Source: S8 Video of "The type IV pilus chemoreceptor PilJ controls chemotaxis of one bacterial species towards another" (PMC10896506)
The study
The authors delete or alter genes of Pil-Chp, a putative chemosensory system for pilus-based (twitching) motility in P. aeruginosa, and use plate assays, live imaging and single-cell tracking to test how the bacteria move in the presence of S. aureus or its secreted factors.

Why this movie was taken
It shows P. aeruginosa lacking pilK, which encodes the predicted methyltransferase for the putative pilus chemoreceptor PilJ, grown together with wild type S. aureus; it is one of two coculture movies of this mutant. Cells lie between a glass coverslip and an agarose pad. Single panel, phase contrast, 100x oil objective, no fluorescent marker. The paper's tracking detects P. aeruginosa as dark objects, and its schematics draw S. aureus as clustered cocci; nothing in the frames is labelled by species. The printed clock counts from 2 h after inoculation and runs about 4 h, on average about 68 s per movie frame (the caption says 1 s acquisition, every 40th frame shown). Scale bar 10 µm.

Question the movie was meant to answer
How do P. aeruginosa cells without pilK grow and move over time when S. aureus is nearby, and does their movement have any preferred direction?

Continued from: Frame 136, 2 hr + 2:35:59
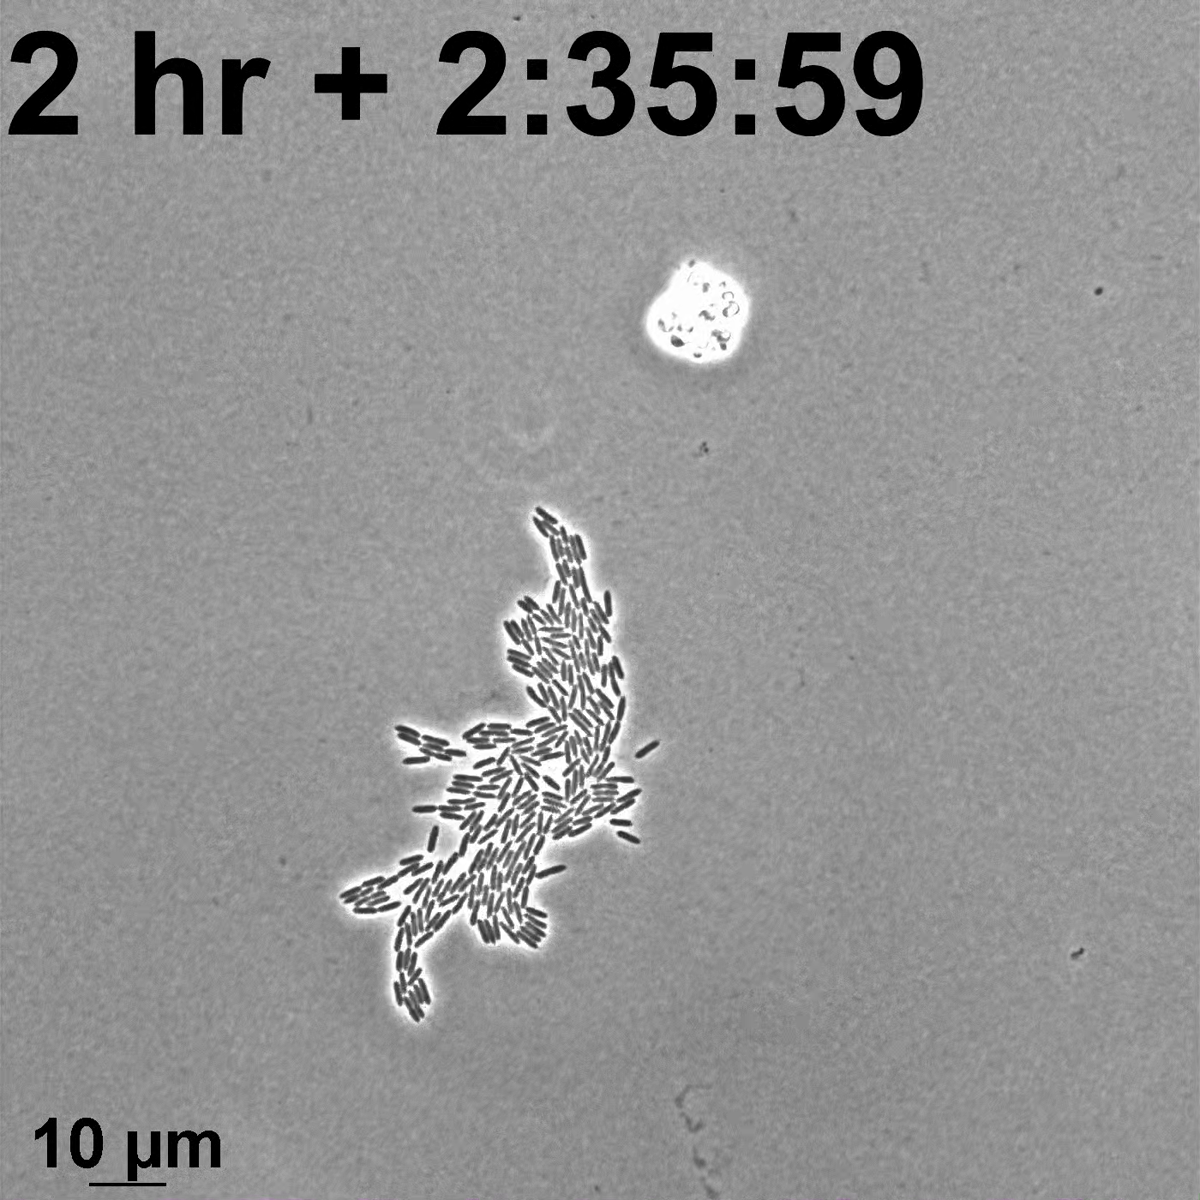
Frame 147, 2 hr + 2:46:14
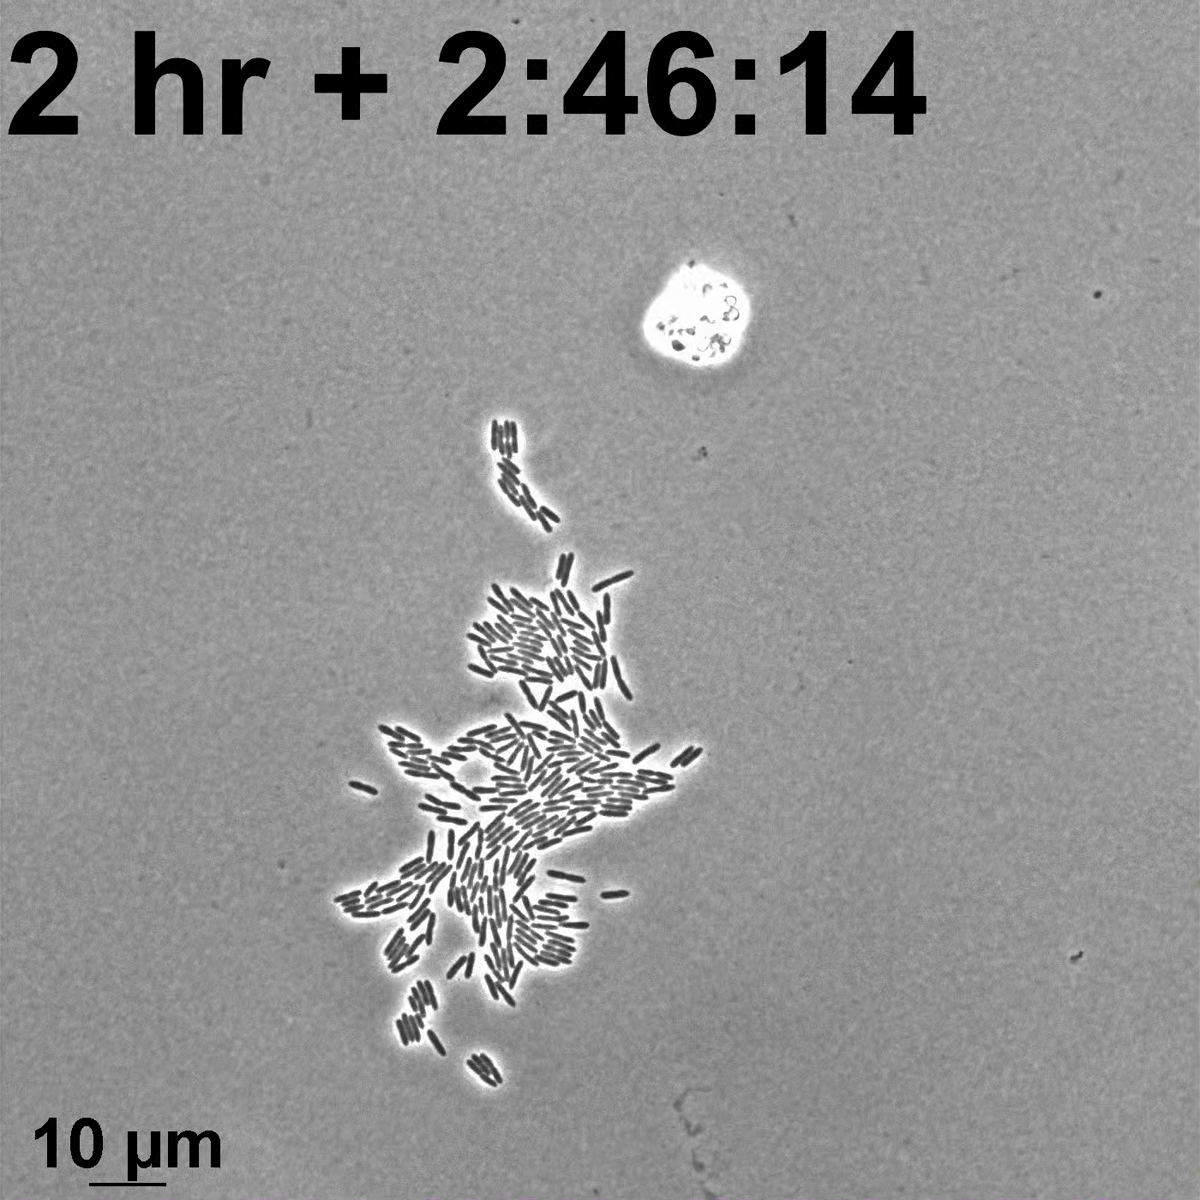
The *pilK* mutant is now clearly twitching, and its microcolony is starting to break up. A raft of about 10 rods splits from the arm facing *S. aureus* between about 2:37 and 2:40, then keeps moving across open surface. Growth pressure cannot push a raft with no neighbours behind it, so type IV pili probably pull it, which supports the earlier inference. Its front advances about 13 µm, and the raft stretches into a chain, as expected if leading rods pull ahead faster than their neighbours follow.

This raft narrows the gap to roughly 21 µm, but its path runs some 60° off the direct line to *S. aureus*. A small raft also breaks from the far end, heading away, and single rods leave both flanks after about 2:43. Rods isolated beside the outer bend earlier have largely been reabsorbed, so detachment can be reversible. Exploration without clear attraction remains the best reading.

The *S. aureus* cluster barely widens.

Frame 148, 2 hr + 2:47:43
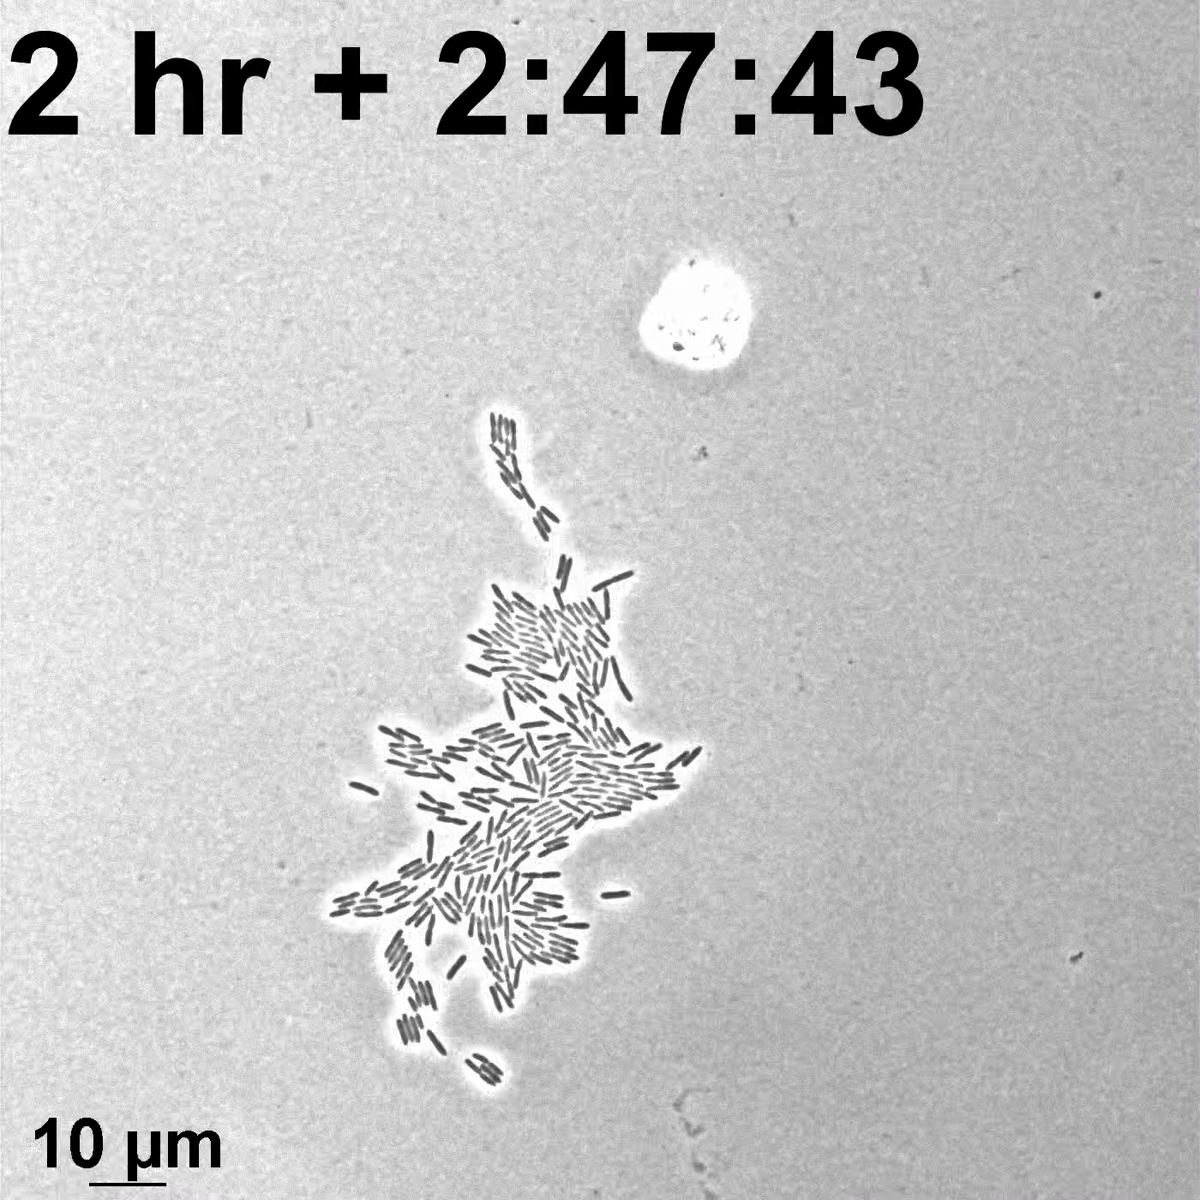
The *pilK* mutant keeps twitching, but its rods mostly trade places locally, probably because separate pilus pulls are competing with cell-cell contacts. In 89 seconds the detached raft advances only about 1 µm, slower than during its breakaway. Its last few rods drop behind until a single rod bridges them to the front, so its members are not moving as a locked unit.

Contacts also re-form. A lone rod off the convex side of the colony, between the outer bend and the far end, moves back about 3 µm to touch the microcolony, and one of two rods lying loose near the far end is no longer beside its partner, perhaps having rejoined a neighbour. Return movements this quick fit pilus retraction better than growth. Other isolated rods hardly move, so activity is intermittent and varies between cells.

The raft's gap to *S. aureus* stays near 20 µm, with no turn toward it. The *S. aureus* cluster's apparent enlargement coincides with a brighter image, so it is not evidence of growth.

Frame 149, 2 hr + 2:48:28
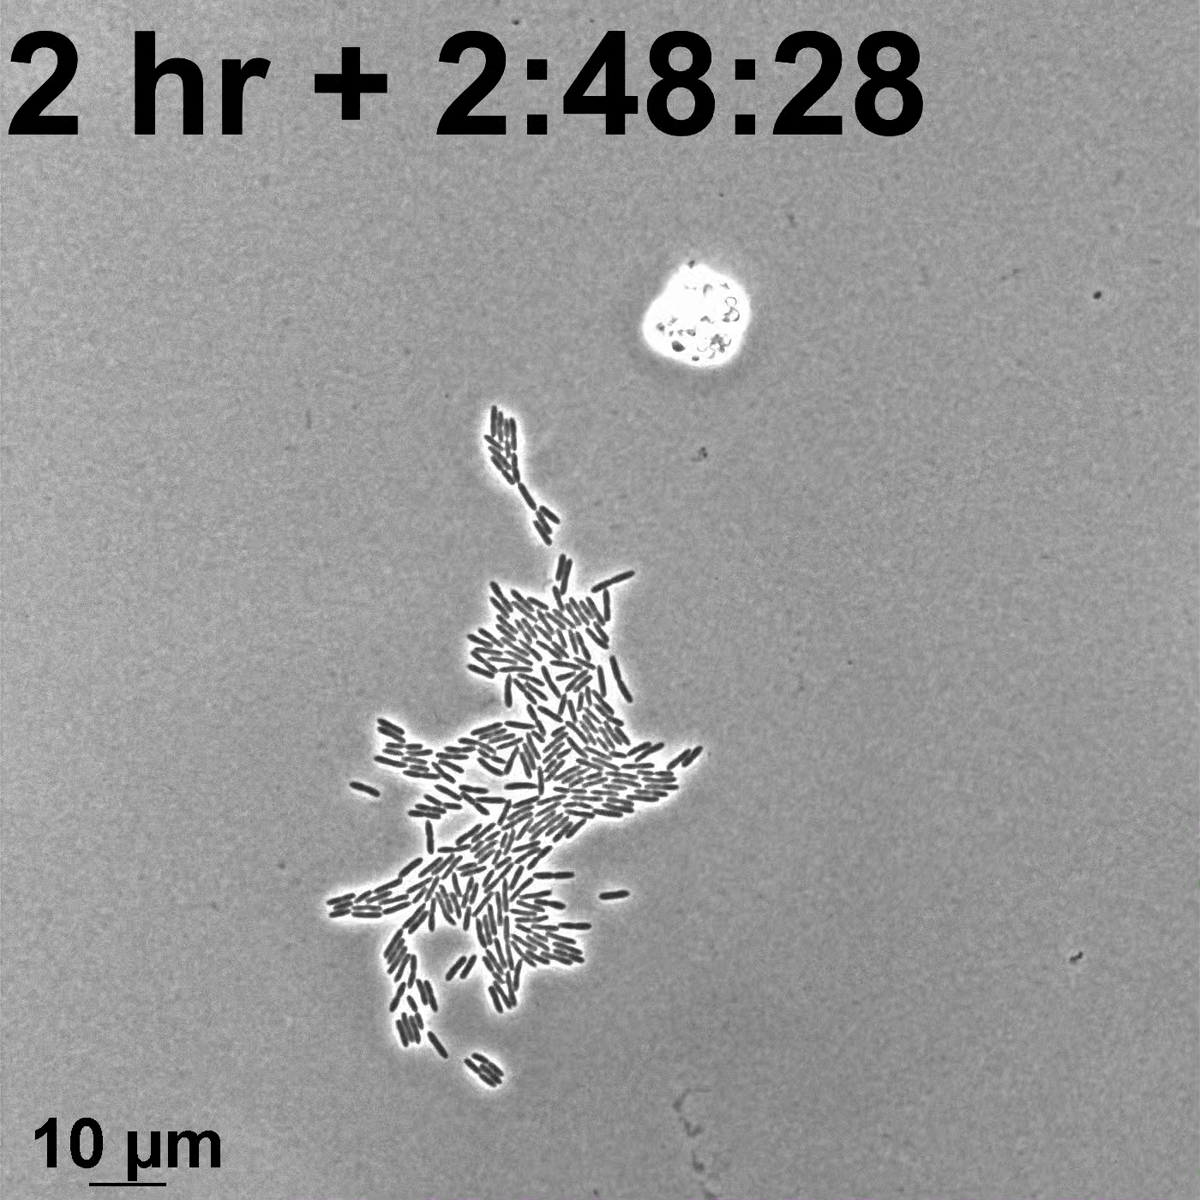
The *pilK* mutant is still reshuffling locally, with no directed advance. In 45 seconds the detached raft's front gains only about 1 µm. Its leading rods slide past one another into a wedge, and a single rod now links them to the pair behind. Pilus pulls of unequal strength on rods held loosely side by side would produce this shear; growth is far too slow.

Near the far end, the rod left alone in the last frame has a companion beside it again. Division would put a daughter end to end, so a neighbour probably twitched in, which strengthens the view that contacts break and re-form within a minute. The isolated rods on either flank stay almost still.

The raft's gap to *S. aureus* remains about 20 µm, with no turn toward it. As the image darkens, the *S. aureus* cluster returns to its earlier apparent size, confirming that its enlargement was not growth.

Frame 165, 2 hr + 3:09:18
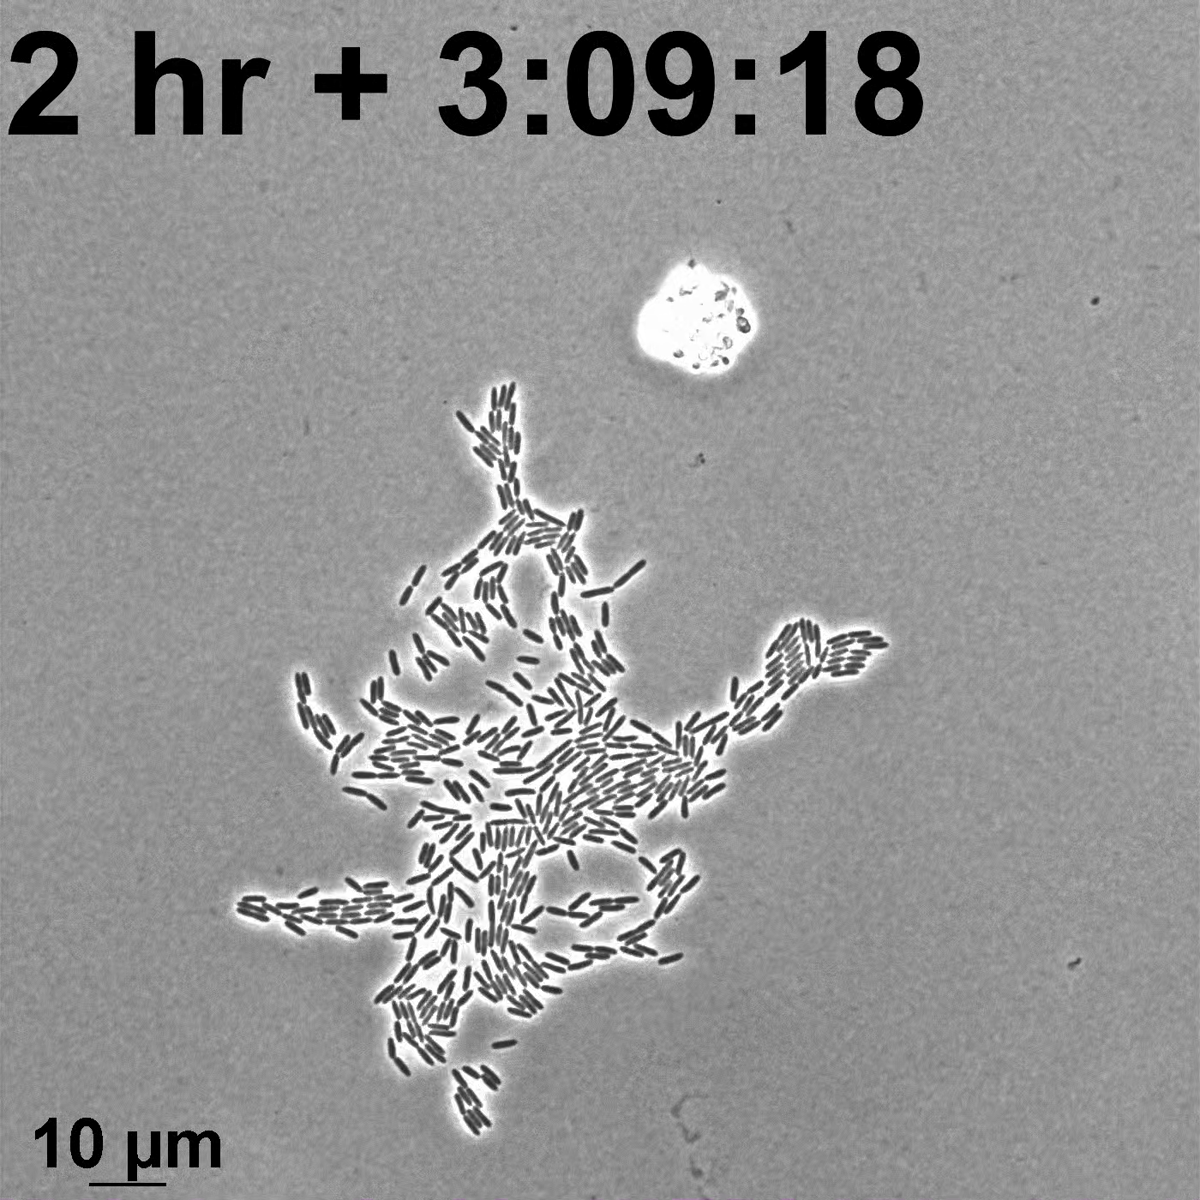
The *pilK* mutant is turning its compact microcolony into a loose network, as pilus pulling draws cohesive streams outward. A new arm from the outer bend advances about 28 µm, including some 13 µm between about 2:57 and 3:01, then nearly stalls as rods crowd side by side at its tip. That burst is far too fast for growth and probably reflects rods pulling in alignment. The arm points about 60° off the line to *S. aureus*, while another on the opposite flank extends about 12 µm away.

The detached raft advances only about 3 µm in 21 minutes, then is reconnected by rods bridging the gap behind it, so whole rafts can also rejoin. One lone rod apparently moves about 10 µm in 90 seconds, away from *S. aureus*; another stays almost still throughout.

The *S. aureus* cluster widens about 10%, helping narrow the gap to about 18 µm. Motility is vigorous, but clear attraction is still missing.

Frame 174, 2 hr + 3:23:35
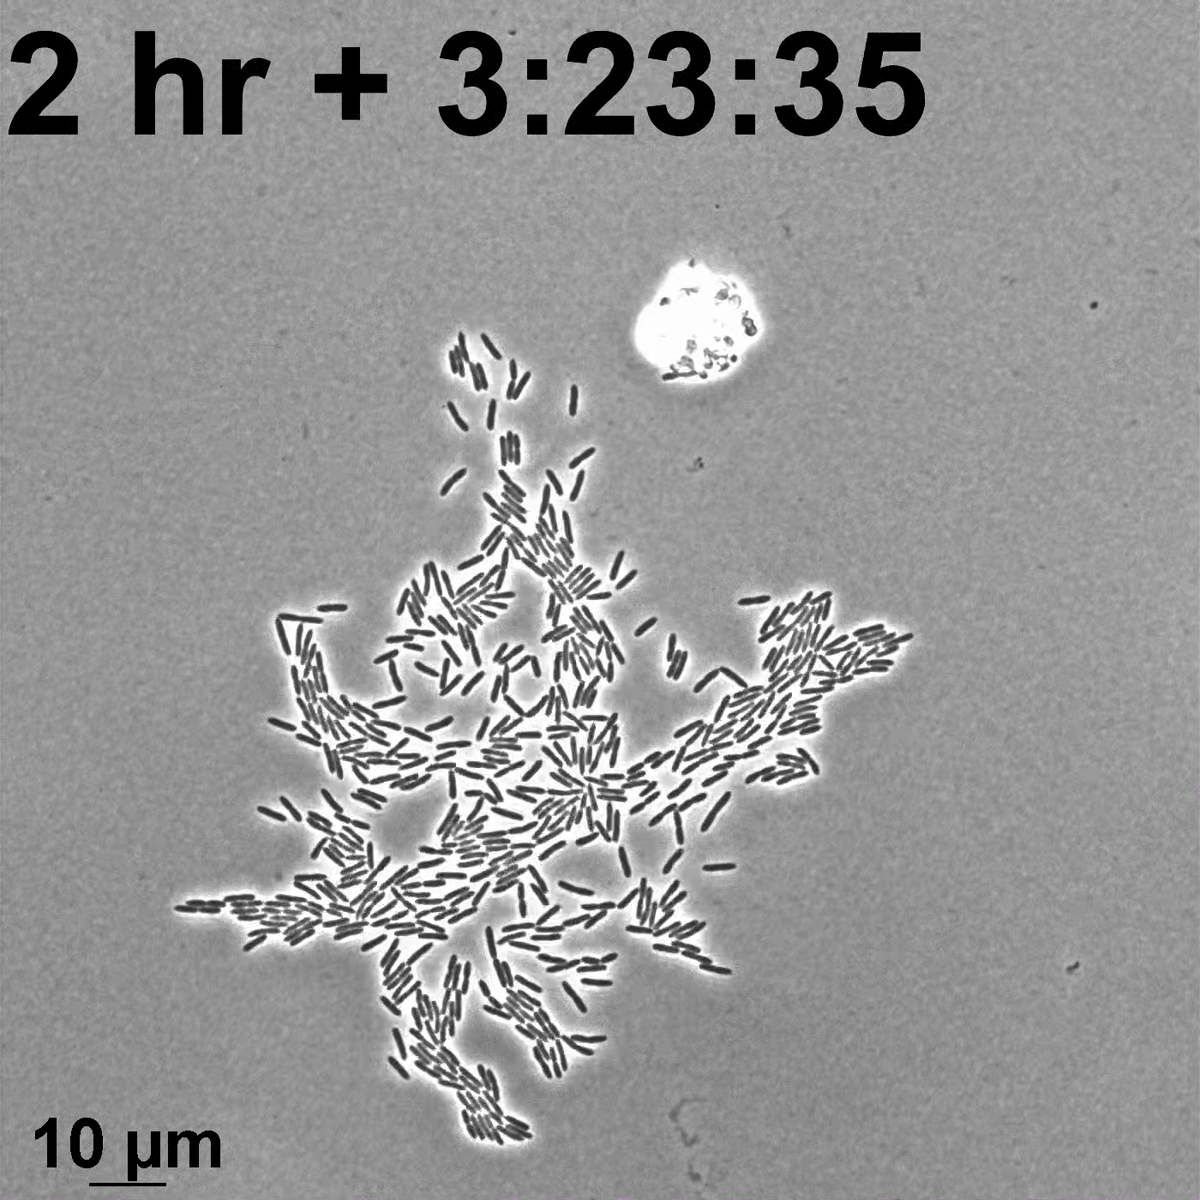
The *pilK* mutant has apparently made its first contact with *S. aureus*: by 3:22:48 one rod lies along the near edge of the cluster, and it is still there. It is probably the leading rod of a pair about 7 µm from the edge at 3:21:15, so it travelled about 12 µm in no more than 93 seconds, a plausible pace for pilus retraction; its partner stays behind.

The route opened as the raft nearest *S. aureus* loosened after about 3:16 and dissolved into single rods and pairs, probably because pilus pulls overcame side-to-side contacts. Most scatter around the old tip, and the foremost move roughly 7 µm past the cluster's flank rather than toward it. Elsewhere, an arm facing away advances about 8 µm, the outer-bend arm broadens, and streams break and rejoin throughout the network.

So a rod lacking PilK can reach *S. aureus*, but one arrival among many headings could be chance or weak residual sensing. The *S. aureus* cluster widens only about 5%.

